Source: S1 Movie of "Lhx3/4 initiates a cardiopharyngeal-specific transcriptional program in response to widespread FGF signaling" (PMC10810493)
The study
The authors work on the tunicate Ciona robusta and ask which transcription factor acts together with FGF signalling to specify the cells that give rise to the heart and some pharyngeal muscles. They use CRISPR-Cas9, driven in the heart founder lineage by the Mesp enhancer, to knock down the candidate Lhx3/4, and compare these animals with controls.

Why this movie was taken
It is the control for the juvenile heart experiment. The animal was electroporated with Mesp>nls::Cas9::nls, a control guide RNA (targeting GFP according to the methods) and PC2>Kaede, a fluorescent marker used to pick transgenic animals. It is a living juvenile at the first ascidian stage (Stage 6, days 7 to 9), in a single transmitted-light view on a confocal microscope; grey levels are not a reporter. The paper describes the juvenile heart as an outer pericardial sphere around a myocardial tube one cell layer thick, near the stomach. No structure is labelled in the frames. Frame interval and scale are not given.

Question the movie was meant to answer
What do the form and movement of the heart look like in a control juvenile?

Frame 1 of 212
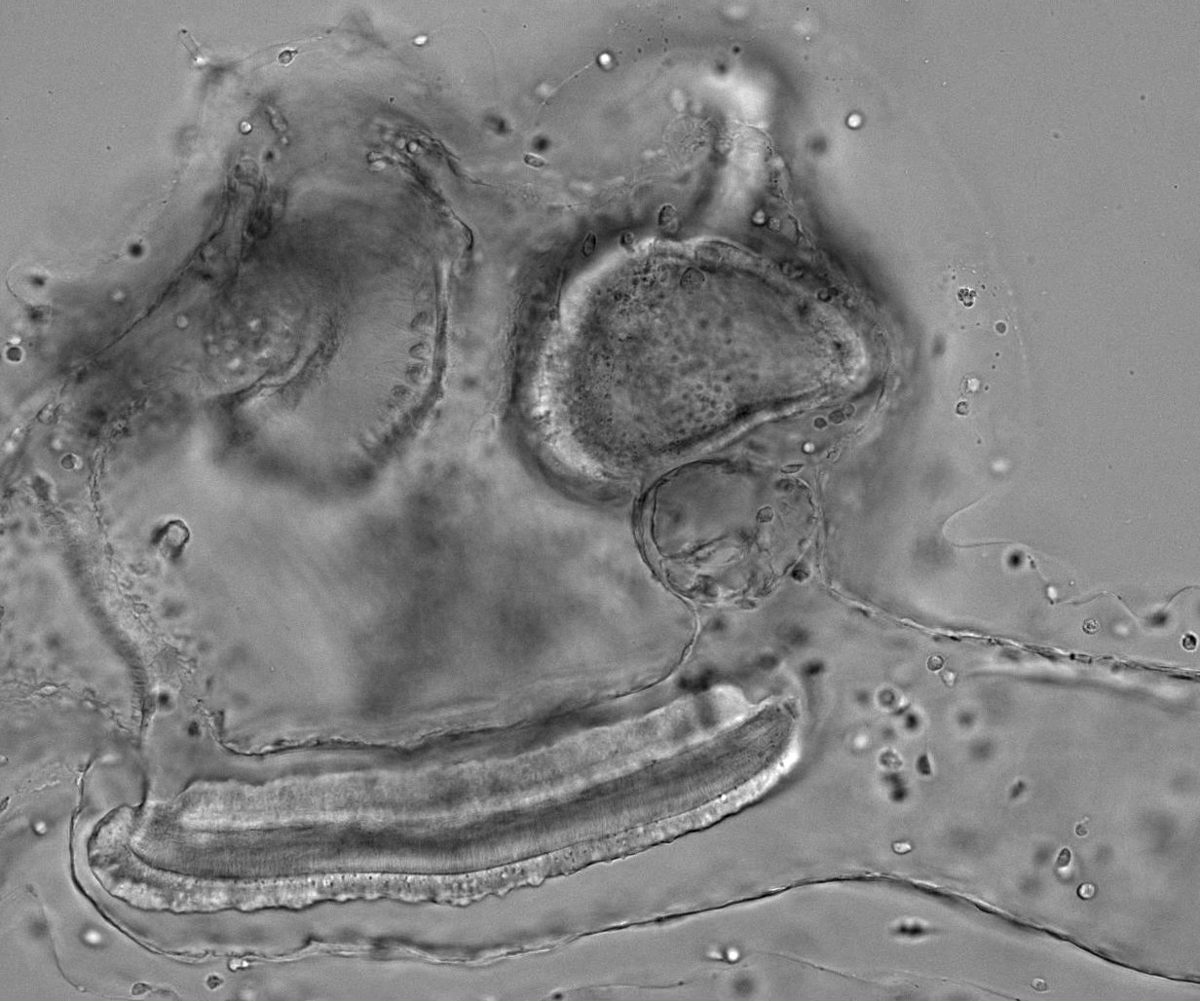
This is a young Ciona juvenile, a filter feeder whose heart lies between the gut and the feeding pharynx. The long, layered bar is most likely the endostyle, the pharyngeal groove that secretes the mucus food net. A striated band rising from its front end is probably the ciliated peripharyngeal tract, and the curved opening edged with regularly spaced cells above is probably a gill slit. The large thick-walled sac fits the stomach.

The round, thin-walled vesicle against the stomach, near the rear end of the endostyle, is the heart: its smooth outer wall fits the pericardium, and the irregular folds inside fit the one-cell-thick myocardial tube. In other work on Ciona, this valveless tube pumps by peristaltic waves that start at one end and periodically reverse, driving blood cells through open sinuses. Rounded cells, probably blood cells, lie around the heart and in the space leading into the stalk.

Cas9 was expressed in the heart founder lineage, but the guide targets GFP, so heart specification should be intact, giving a baseline for Lhx3/4 loss. The heart has formed a closed pericardium with folded tissue inside; one frame cannot show whether it is beating or its contraction phase.

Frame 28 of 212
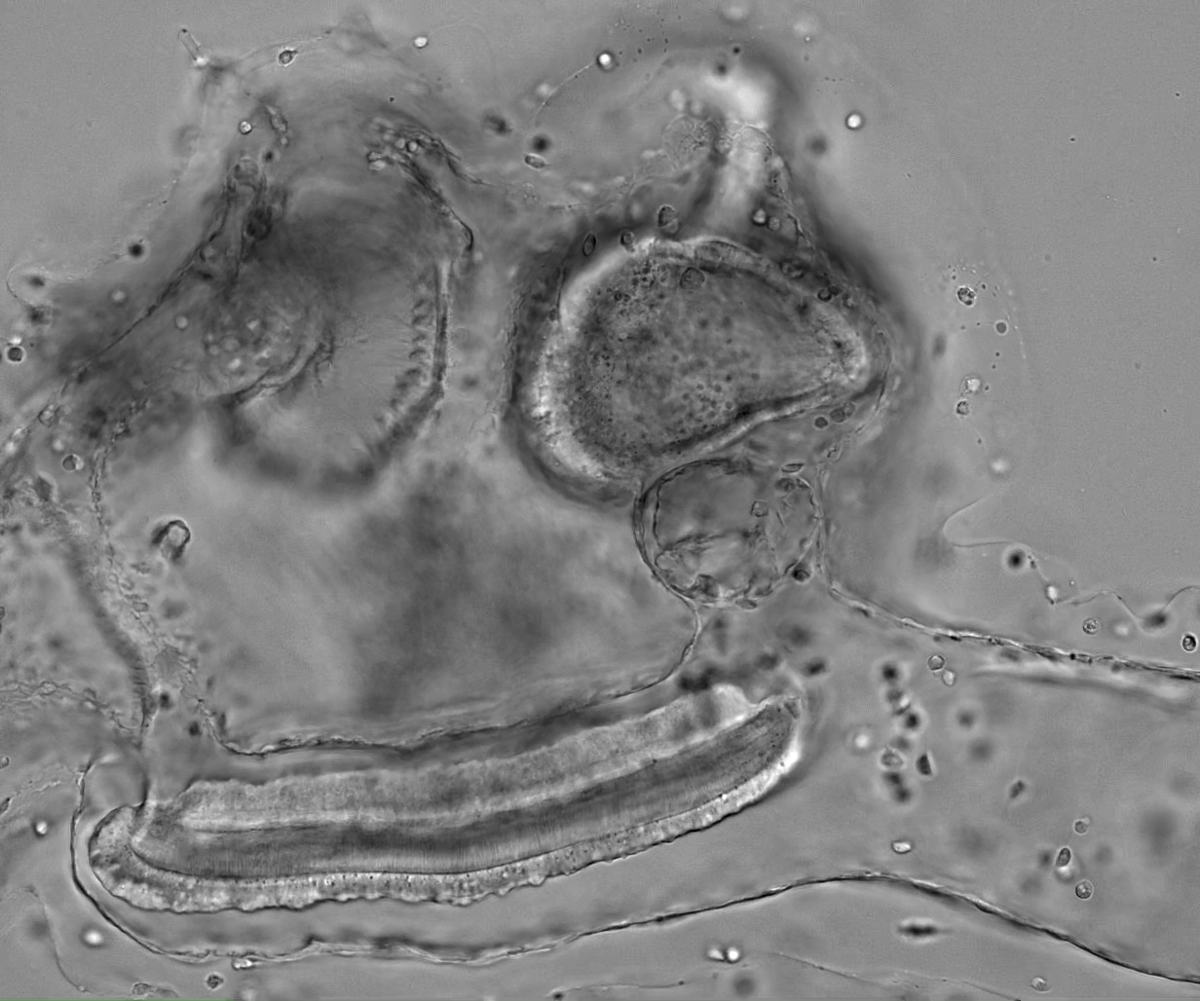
The heart is beating: one contraction wave crosses the myocardial tube early in this interval, then the tube rests. Around frame 4 the part of the tube next to the stomach is squeezed first, its smooth wall crumpling into folds; as it springs open again two frames later, the part toward the endostyle bunches into a compact mass and then relaxes. The wave therefore runs from the stomach side toward the endostyle side. In other work, Ciona hearts have an independent muscle pacemaker at each end of the tube [PMC5715705], so the one on the stomach side is probably leading here. The pericardium barely changes outline, so the muscle moves inside a stable, probably fluid-filled sac.

Blood cells near the base of the stalk shift around the time of the beat, then stay nearly still, as expected when the pump stops driving flow. In other work, Ciona hearts pause between series of beats, often before reversing direction. This rest could be such a pause, but a reversal has not been seen.

The spacing along the gill-slit edge also changes, so what I called regularly spaced cells is probably, at least partly, waves of beating cilia.

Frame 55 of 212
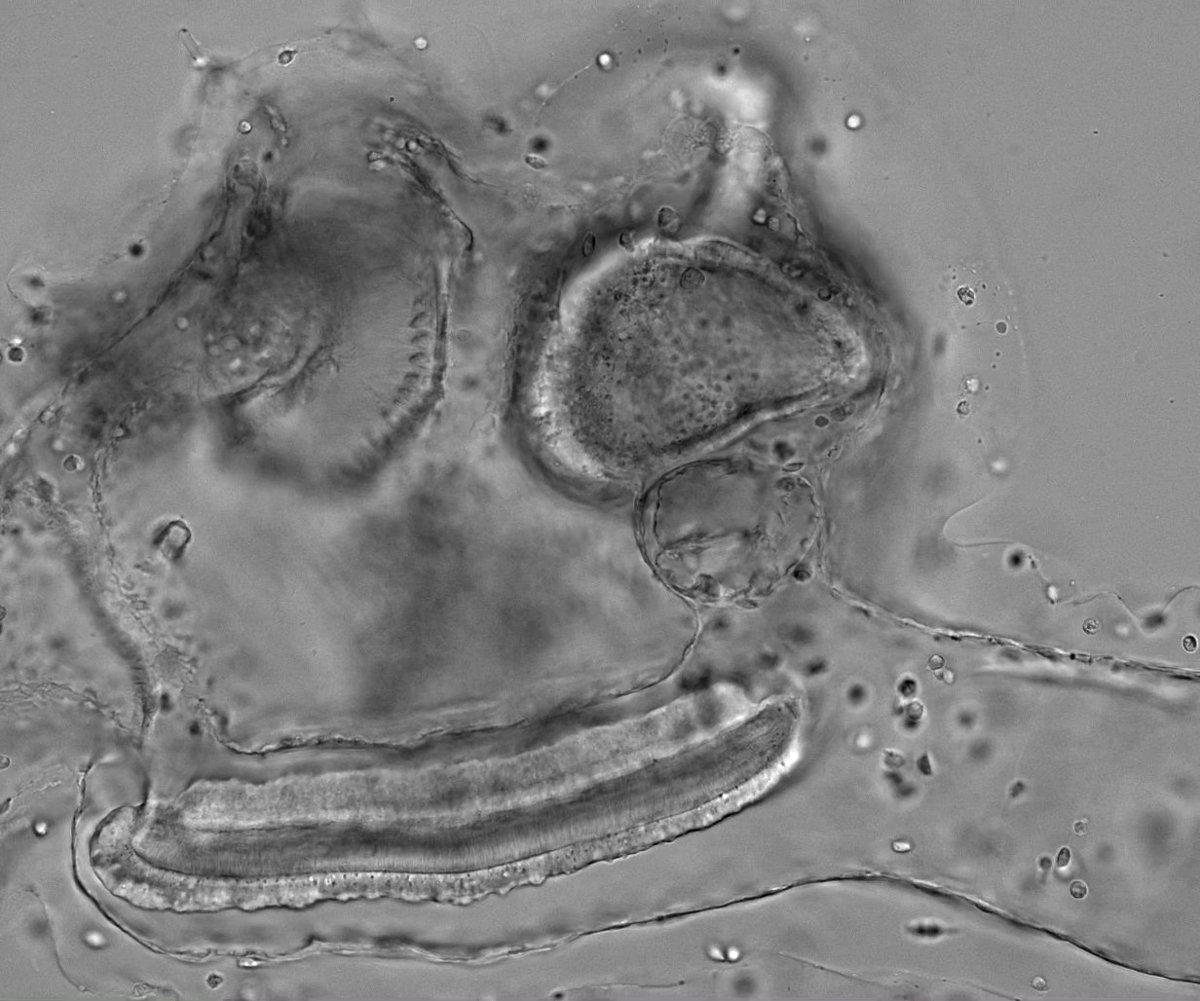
The heart beats once more, early in this interval, and the wave again starts beside the stomach. At frames 30 and 31 the stomach-side part of the tube crumples while the part toward the endostyle stays open; by frames 32 and 33 the first part has refilled and the second is bunched. The wall then returns to almost exactly its earlier resting shape, while the pericardium hardly moves.

The beat appears to move blood the same way. A rounded cell, probably a blood cell, lies in the stomach-side part beforehand; as that part squeezes, a cell shows in the endostyle-side part, and a frame later none is left. It was probably pushed along the lumen and out toward the endostyle, although the frames are too far apart to be sure it is one cell. A dark cell meanwhile arrives between heart and stomach, as if drawn toward the refilling end, and cells at the stalk base shift before settling.

A second isolated beat in the same direction weakens my earlier idea of a pause before reversal: the rest is more likely the relaxed phase of a slow rhythm. The gill-slit cilia still change pattern during the rest, so they probably beat independently of the heart.

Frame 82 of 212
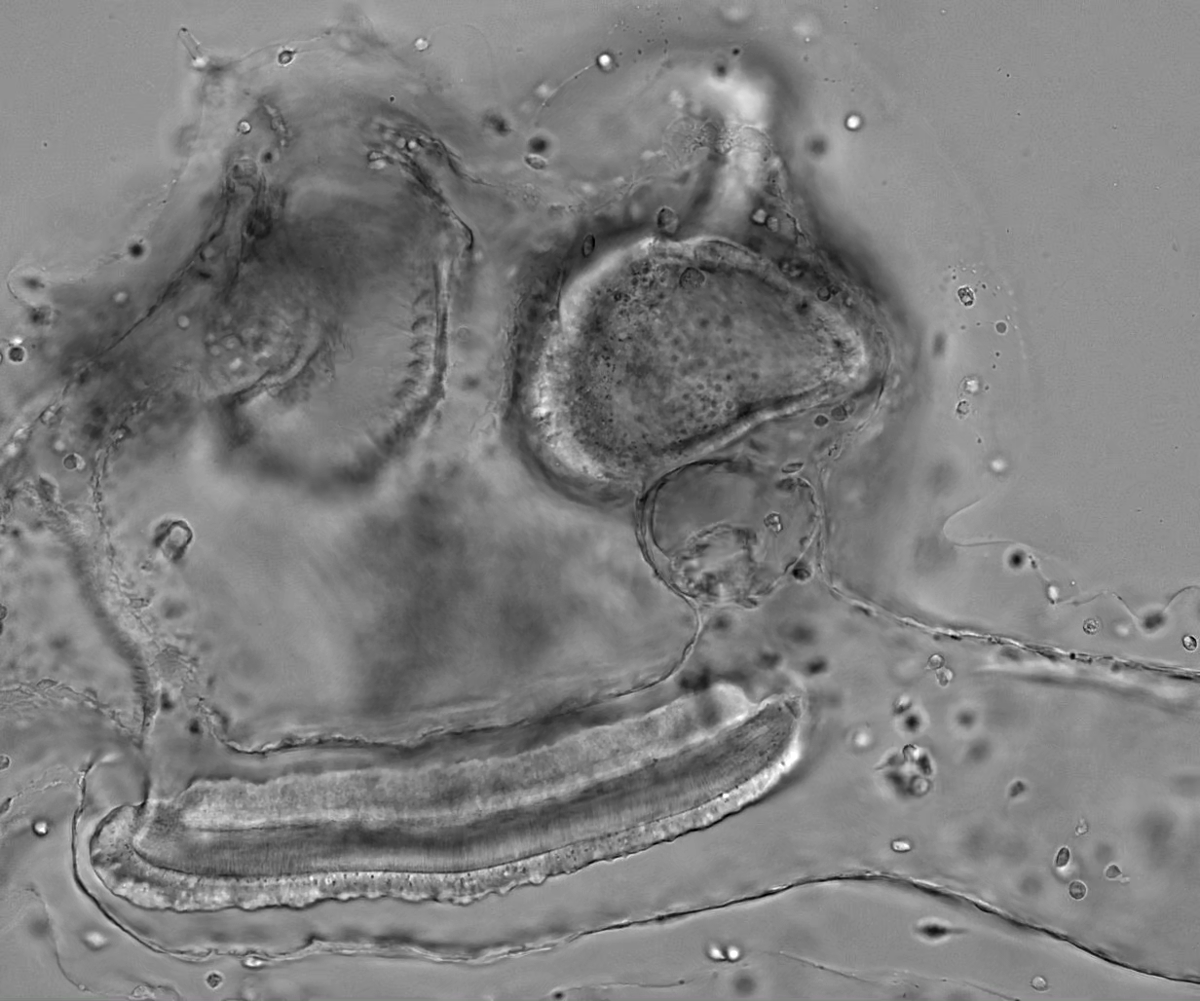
The heart stays relaxed for most of this interval, then gives a third beat just before the current frame. The folds keep one resting shape until frame 80, when the stomach-side part of the tube crumples. By the current frame that part has reopened into a clear space and the wave has moved on, drawing the wall on the endostyle side into a compact arch. The direction is thus the same as in the first two beats, and the pericardium again barely changes outline. This rest, about 50 frames, is nearly twice the gap between the first two beats, so the slow rhythm I suggested is irregular.

The beat moves blood. The dark clump of cells that had waited between heart and stomach leaves its place as the stomach-side part is squeezed, and a similar clump appears inside the tube a frame later. It was probably sucked in as that end reopened behind the wave, which would make the stomach side the inlet and the endostyle side the outlet for these beats.

Cells at the stalk base, which had only turned or shifted slightly, regroup and spread farther from the heart, as expected if the outflow pushes them.

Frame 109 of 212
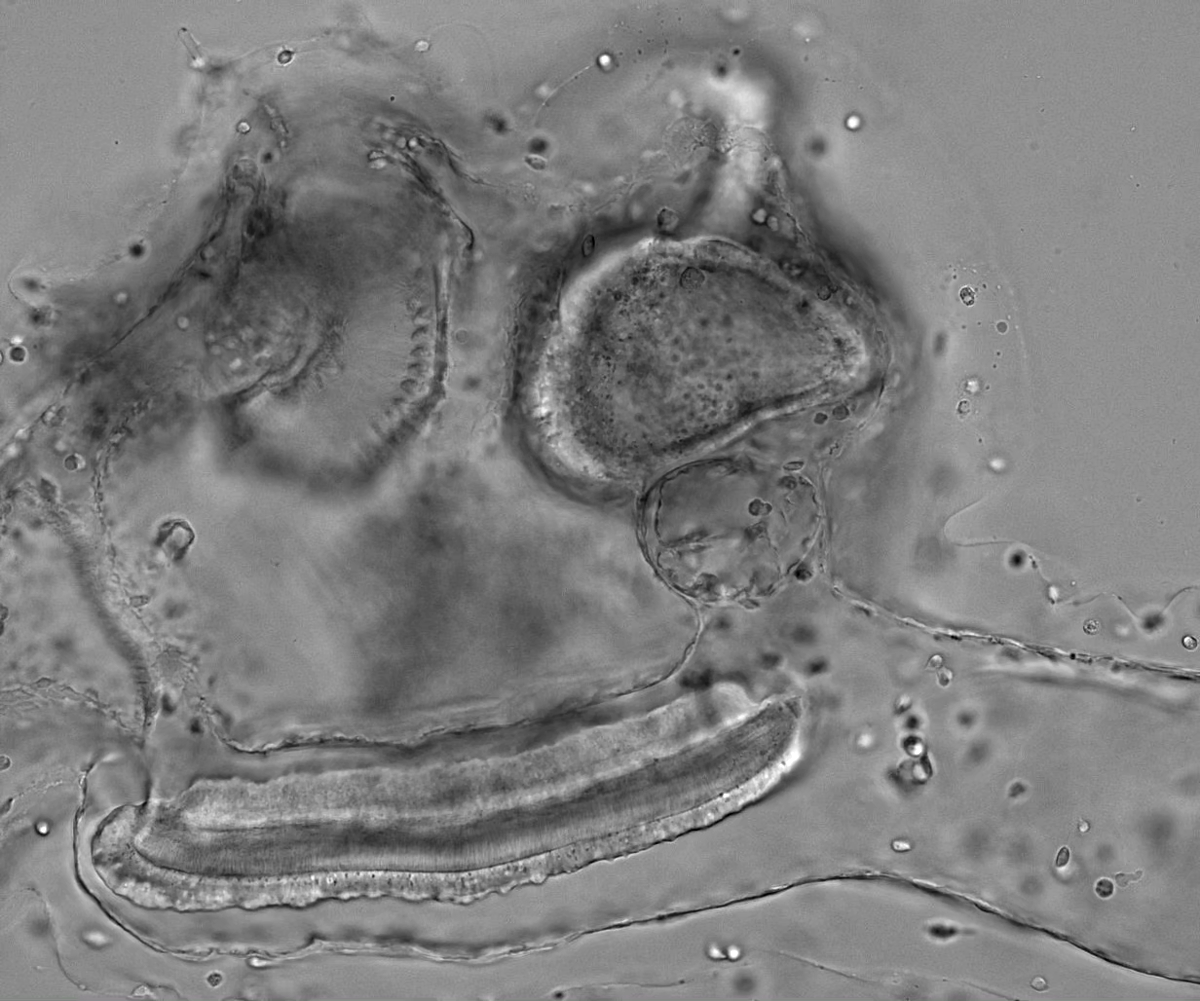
The heart finishes its third beat and goes back to rest. The wave has reached the endostyle side, and the wall there relaxes quickly: within about four frames the compact arch has opened into the same folded resting shape seen after earlier beats, and it holds that shape to the current frame. This repeatable recovery suggests that the muscle lets go and the thin tube springs back, probably helped by refilling with blood, while the pericardium keeps its outline.

The clump of cells that came in with the beat stays within the stomach-side part of the tube, moves slightly toward the stomach as the wall relaxes, then only turns in place. It probably sits in blood that has stopped moving, waiting for the next beat to drive it on. A loose cell in the pericardial cavity is less likely, given that the clump arrived from outside during the beat.

Cells at the stalk base and in the stalk shift only slightly, as expected without sustained pumping, while the cilia along the gill slit still change pattern.

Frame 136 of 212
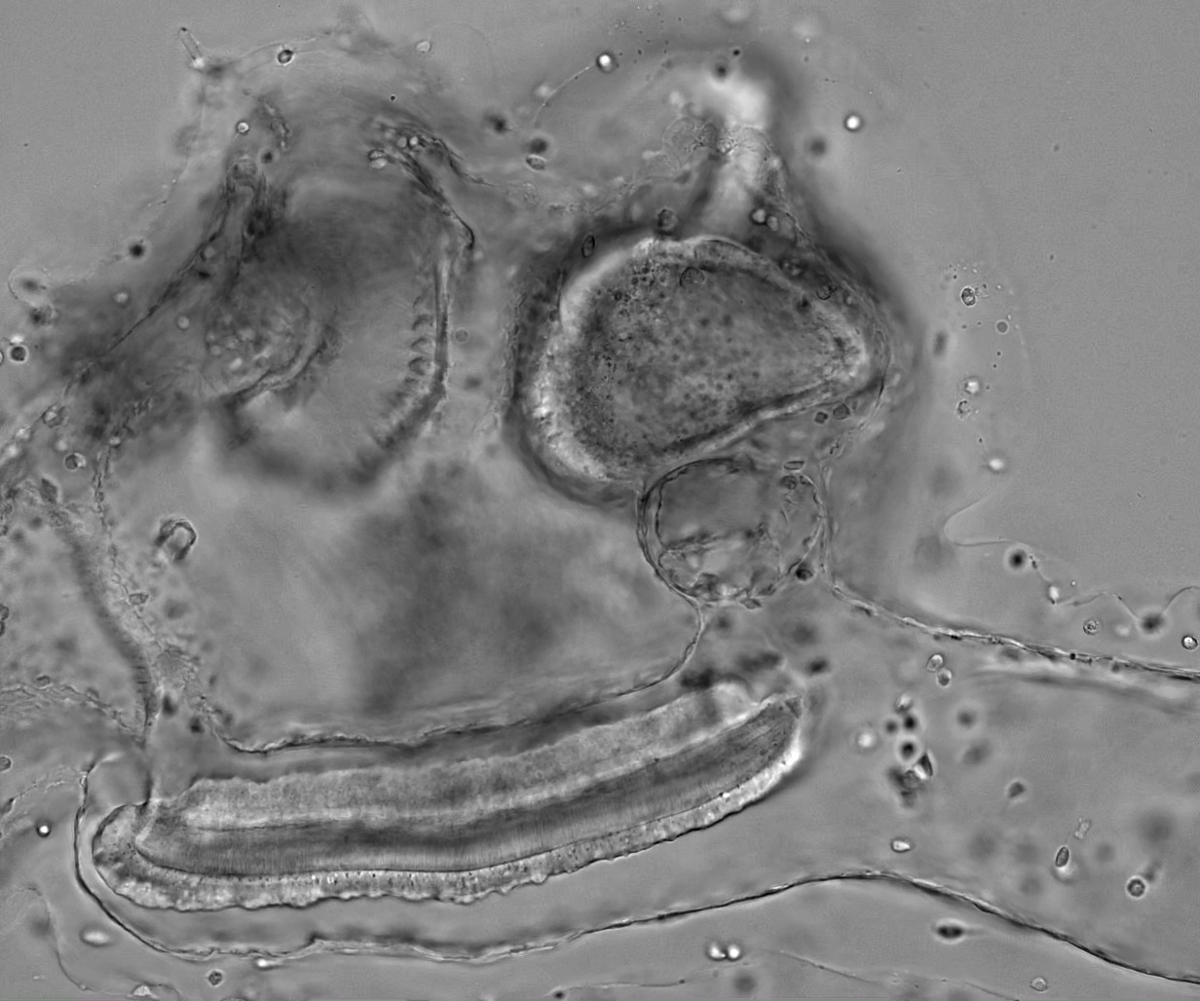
The heart beats a fourth time after another long rest, and once more the wave runs from the stomach side to the endostyle side. The myocardium holds its relaxed shape for more than half the interval. At frames 126 and 127 the stomach-side part crumples into slanting ridges; then it refills while the wall on the endostyle side bunches, and the tube soon recovers its open outline. The pericardium again hardly moves. This rest is about as long as the one before the third beat, so the heart seems to be in a slow, intermittent phase with one leading end.

The clump of cells that had waited in the stomach-side part is carried with the wave: as that part squeezes it appears in the endostyle-side part, and within two frames it is gone. Almost at once a blurred cell shows just outside the heart on the endostyle side and moves toward the endostyle. The clump cannot be followed through the opening, but this is what expulsion from the lumen should look like.

Farther out, clustered cells at the stalk base rearrange around the beat, and one cell in the stalk shifts farther from the body. This fits outflow toward the endostyle and stalk, though that cell was already drifting slightly.

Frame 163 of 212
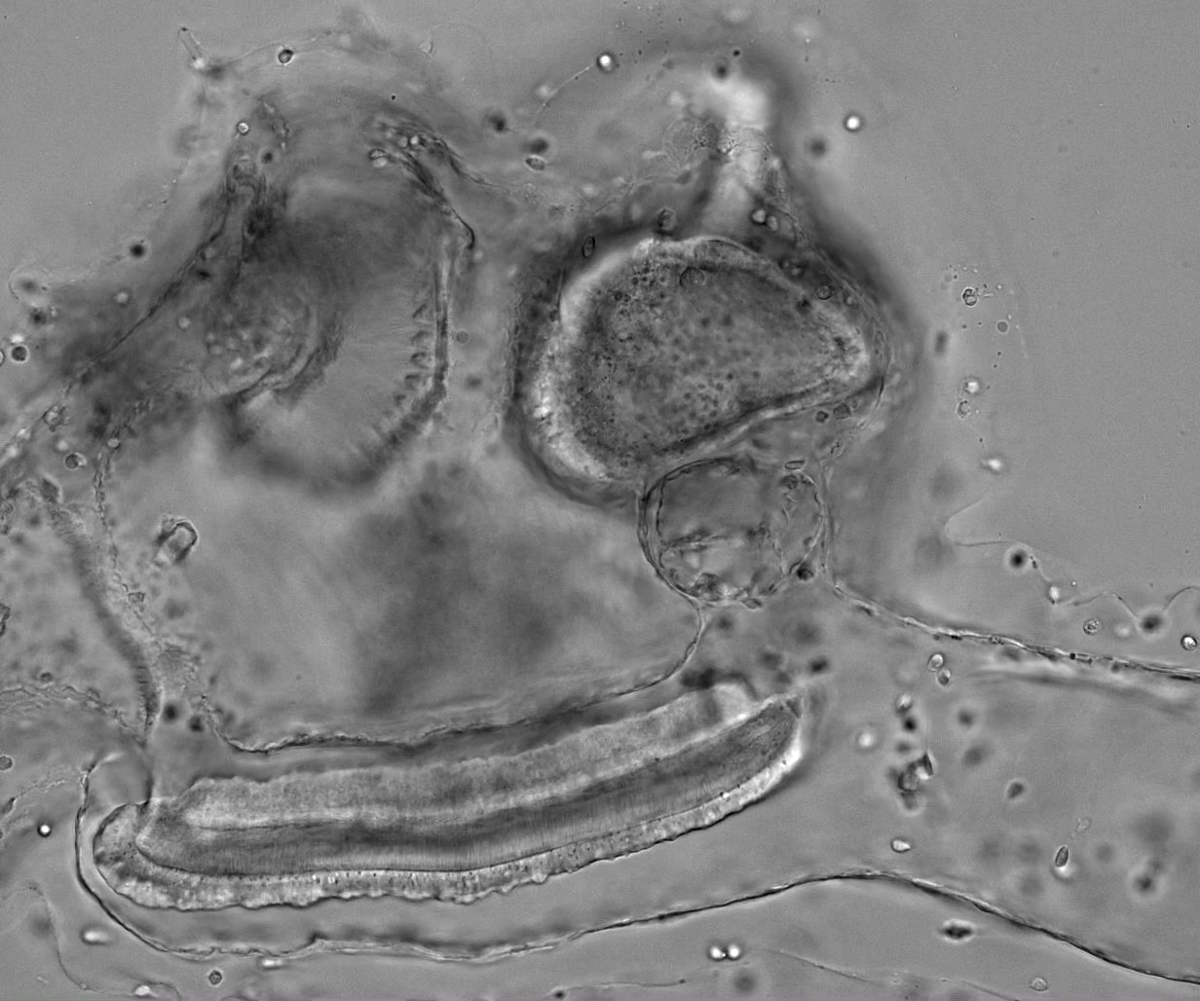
The heart rests through this interval: the myocardium keeps the open, folded shape it recovered after the fourth beat, inside an unchanged pericardium. The tube wall shows no creeping shift, so the muscle is probably fully relaxed between discrete contractions rather than slowly tightening toward the next. This rest is not yet longer than the previous two, so it fits the slow, intermittent rhythm and is no evidence of a reversal.

The clump of cells lost at the fourth beat does not drift back, which favours expulsion over a brief change of focus. The clustered cells at the stalk base rearrange slightly, and a cell farther into the stalk shifts and blurs, all without a visible beat. Slow drift, crawling or residual flow could explain this, so small movements in the stalk are a poor guide to pumping; the cells carried through the heart itself are the better one.

The gill-slit cilia still change pattern while the heart is still, again supporting independent control.

